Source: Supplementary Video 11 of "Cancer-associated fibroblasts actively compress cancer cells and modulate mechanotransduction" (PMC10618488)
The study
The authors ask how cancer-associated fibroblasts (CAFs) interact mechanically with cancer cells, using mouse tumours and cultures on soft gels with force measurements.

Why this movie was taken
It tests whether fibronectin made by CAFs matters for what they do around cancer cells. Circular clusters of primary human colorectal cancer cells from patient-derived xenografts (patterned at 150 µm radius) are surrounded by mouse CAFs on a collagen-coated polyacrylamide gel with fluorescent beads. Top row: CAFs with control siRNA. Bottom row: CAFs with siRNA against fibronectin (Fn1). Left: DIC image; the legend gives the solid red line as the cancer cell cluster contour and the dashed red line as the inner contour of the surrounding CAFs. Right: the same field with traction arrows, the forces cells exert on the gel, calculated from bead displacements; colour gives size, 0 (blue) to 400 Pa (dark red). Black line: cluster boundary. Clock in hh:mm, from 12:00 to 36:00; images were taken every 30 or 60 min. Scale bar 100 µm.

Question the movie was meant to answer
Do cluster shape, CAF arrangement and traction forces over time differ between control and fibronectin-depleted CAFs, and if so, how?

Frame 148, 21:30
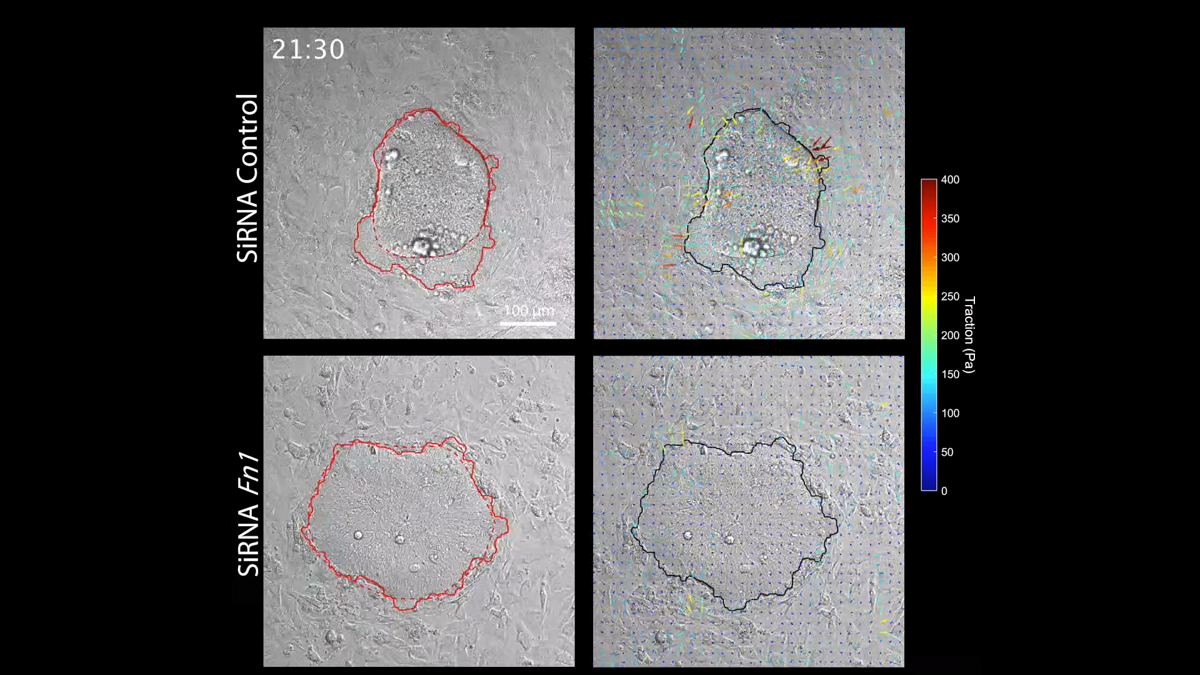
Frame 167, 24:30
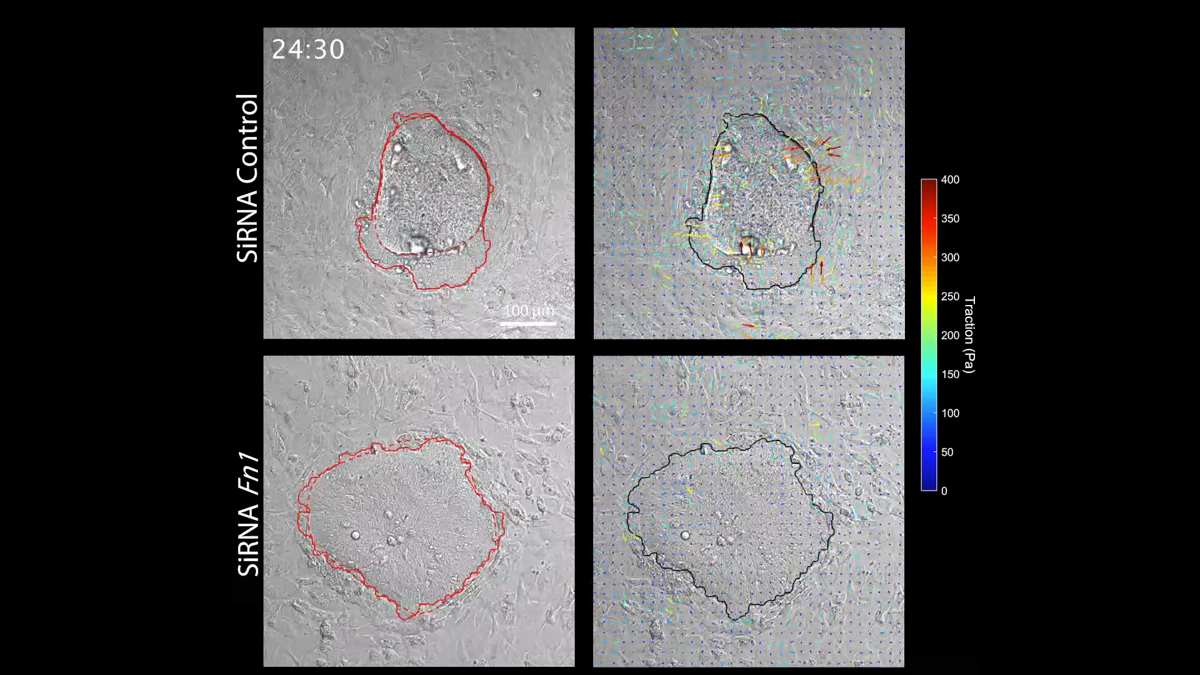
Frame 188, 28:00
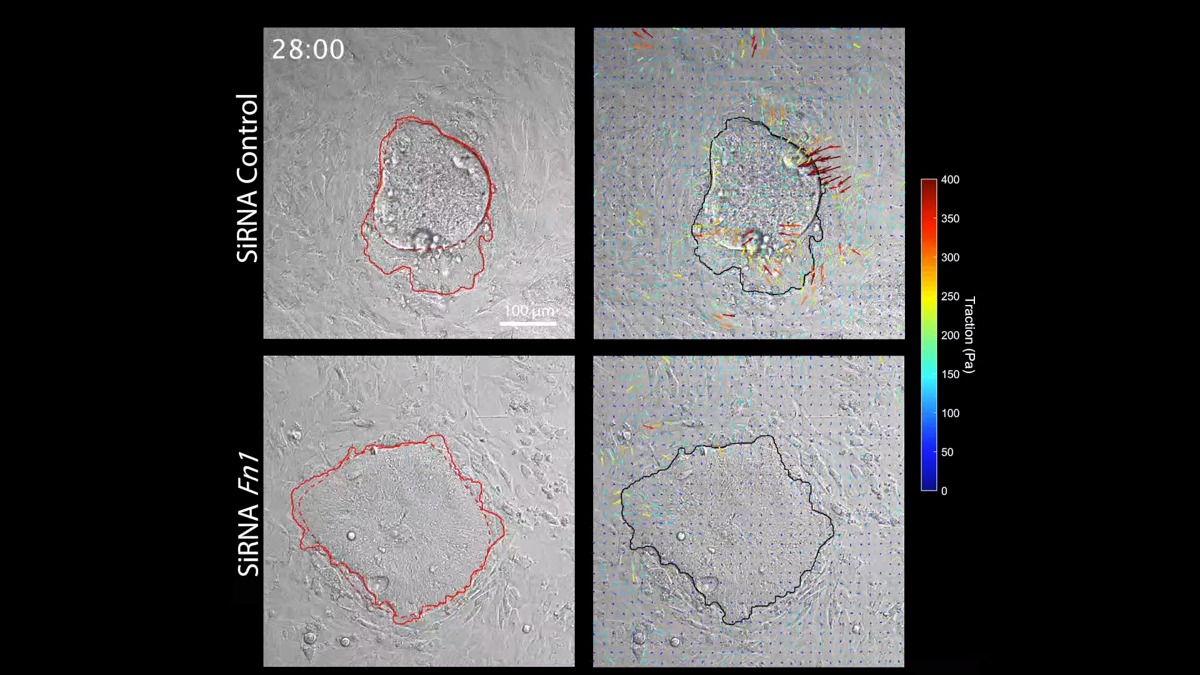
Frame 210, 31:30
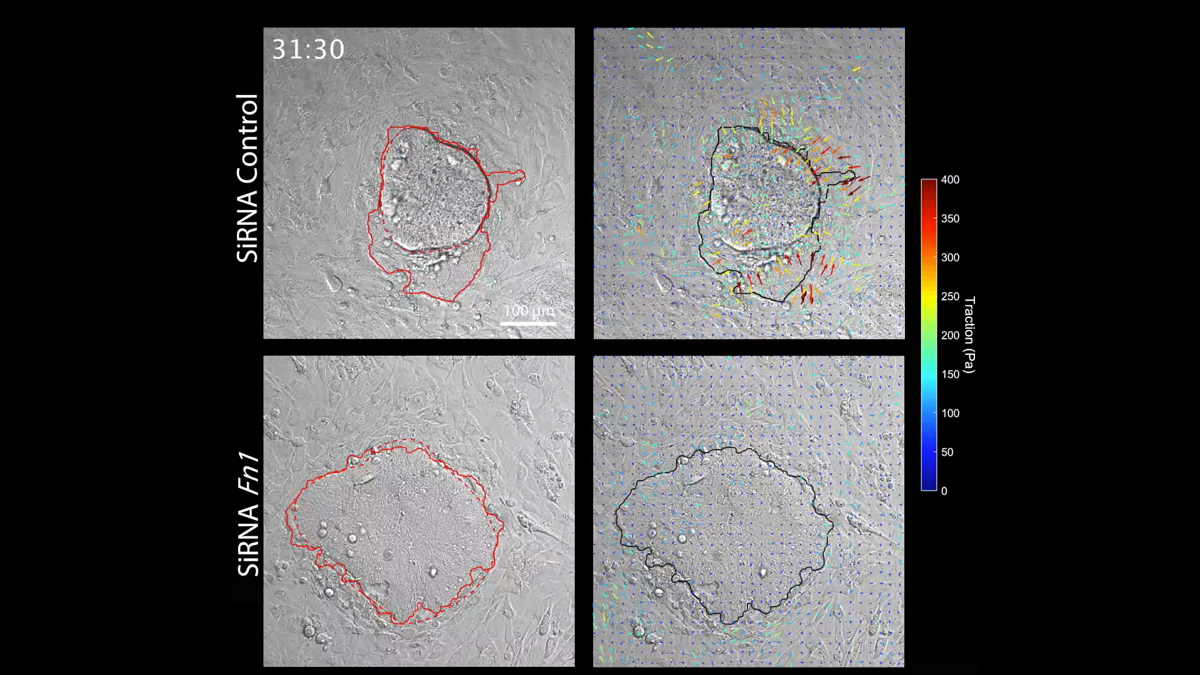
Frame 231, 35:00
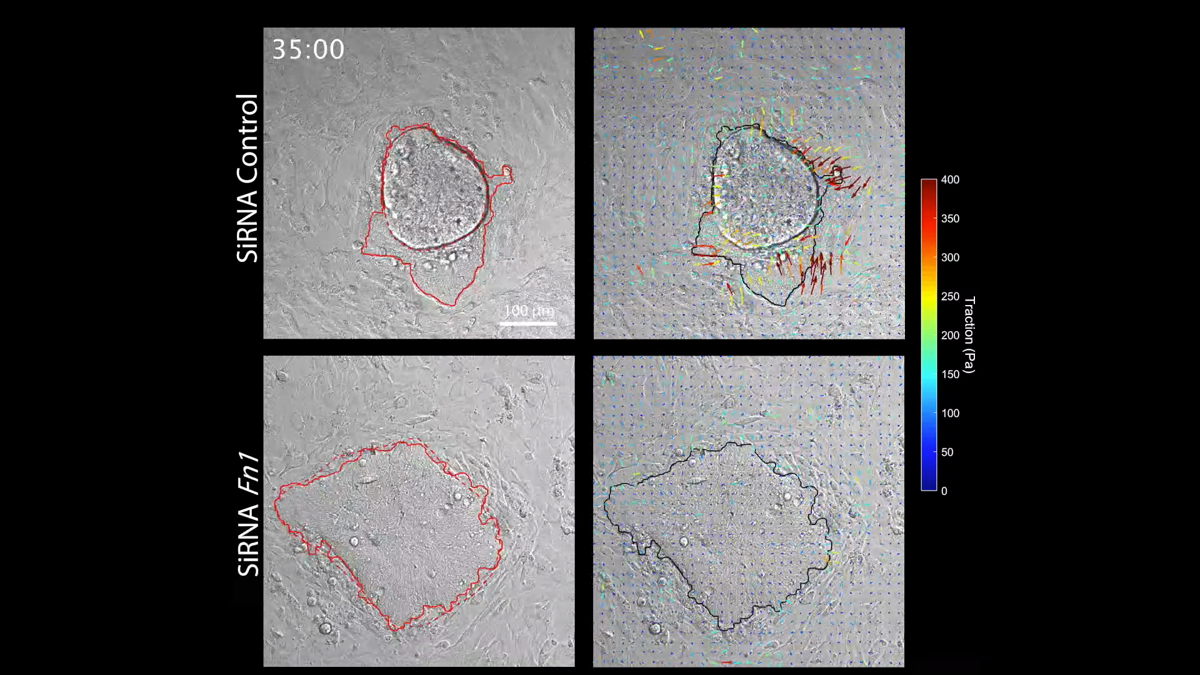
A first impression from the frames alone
Flat fringe acts as an internal control: only enclosed cancer cells round up. Within one island and one medium, cells inside the CAF contour become dark, coarse and steep-edged, while cells outside the contour but inside the cancer outline look flat to 36:00. A soluble CAF signal or spontaneous dewetting of the whole island would be expected to affect both. The split instead favours a local effect of the ring. The fringe also shows that the ring can divide a cancer island into two compartments with different shapes, which the notes record but do not use as a test of mechanism.

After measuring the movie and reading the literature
Fibroblast ring splits tumour island; fringe probably covered
Cancer cells inside the closing fibroblast ring form a coarse, steep-edged mass while those outside look smooth, but in labelled sister cultures such outside cells lie under fibroblasts, so they are probably not an untouched control.

What cannot be tested comes first: Movie 11 has no cell label and no z-stack, so the cover and height of its fringe are inferred from sister cultures, and no cell was tracked.

The picture itself is real in the one control island shown. From about 17 h the fibroblast edge and the cancer outline part company at the lower side. Cells inside become a dark, coarse, steep-edged mass; cells outside look smooth to 36:00. Core contrast doubles, from 8 to about 16, while the fringe fluctuates between 6 and 12 without a sustained rise. Some fringe readings (10-12) exceed the core's starting value, probably because of debris. The single fibronectin-depleted cluster stays at 7-10.

A ring-split island appears in 3 of 4 other movies opened; the fourth, Movie 6, has no cancer outline. In Movie 5 bud contrast goes from 16 to 23 and the lobe from 12 to 9, although the bud area was already coarser at the start and the lobe partly recovers from 6.6. In Movie 3 labelled cancer cells outside the ring are dimmer than the bud. Only Movie 2 labels both cell types, and there (1 of 1) the outside cells are cancer cells with fibroblast signal above them, while the bud is open on top. Axial blur limits that view.

The ring is therefore best read as the rim of a hole in a fibroblast sheet sliding over the island. In Movie 11 the drawn rim recedes by about 65 µm along one band while the cancer edge moves out by about 30 µm, which fits this reading without proving it. The fringe box also gains strong traction, though it includes bordering fibroblasts and the core had more strong arrows earlier.

Cells that are probably covered, touched and sheared by fibroblasts are not untreated controls. The split fits a local effect and weakly disfavours a uniform soluble signal acting alone. It does not separate force from contact, and it does not exclude dewetting. Fibronectin depletion, contractility inhibitors and myosin-null fibroblasts are stronger tests, though the drugs act on both cell types. 'Flat' is also unsafe: covered cells in sections are lower than the bud but not thin.

The source paper already has this. It states that the ring slides on top, shows a section, draws both contours, and sketches and models covered and uncovered zones. Conditioned medium did not reduce growth; shape was not tested. The nearest other paper opened describes fibroblasts spreading over compressed spheroids.

What may remain is comparing YAP or proliferation between covered and exposed cells of one island; I measured none, and did not view Figs 3, 6 or every supplement page.

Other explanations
1. Fringe is CAFs or debris wrongly outlined (about 7%). For: debris is visible, no label here. Against: outside cells carry the cancer label in 2 of 2 labelled movies, 2 and 3.
2. Fringe is cancer cells free of CAFs, the reader's implied view (about 6%). For: no CAF label in Movie 11; fringe contrast (8-9) is above the CAF field (4-5) and close to the uncovered Fn1 cluster (7-10), so DIC alone does not exclude it. Against: Movie 2, Fig 1c, Supp Fig 5 and the text 'slid on top'.
The next three concern cause, and are not exclusive of the above:
3. Spontaneous dewetting. Not excluded by the fringe, since dewetting can leave pinned edges. Better evidence: one flat Fn1 cluster, ring relaxation and traction loss with blebbistatin or Y-27632 in 2 of 2 islands of Movie 6, and the reported failure of myosin-IIA-null CAFs to deform clusters (text only). The drugs also reach the cancer cells, so they are not CAF-specific.
4. Uniform soluble CAF signal. Only weakly disfavoured by the split. Conditioned medium did not reduce growth, but shape was not tested. A soluble signal combined with cover or contact remains possible.
5. Optical effect: DIC contrast lowered by an overlying CAF layer or focus. Probably contributes, size unknown. A real height difference is seen in Movie 2 and Fig 1c, but the covered cancer layer there is not thin.

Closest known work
PMC10618488 (source paper, opened): same system and same two compartments, with the covered geometry shown, drawn and modelled. What is left as new: only the proposal to use the fringe as an internal control, which the covered geometry undermines.
PMC10869726 (opened, passages only): fibroblasts spread over cancer spheroids in alginate capsules under compressive stress. Same: fibroblasts cover cancer cells. Differs: external confinement drives it; the passages read describe no ring, bud or fringe.
PMC4309897 (not opened, abstract start only): supracellular contractility closes epithelial gaps, with gap-edge tractions that first point away from the centre. A lead only.

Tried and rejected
Automatic fringe segmentation from the red lines failed once the dashed line split the island; the fringe columns of both, and the core, rim-area and near-edge columns that depend on it, are not used. Automatic detection of the white ring in Movie 2 found nothing; fixed discs were used instead. Dewetting literature searches gave nothing on this coculture. Fringe as wrongly outlined CAFs: judged unlikely from labelled movies, not excluded in Movie 11.

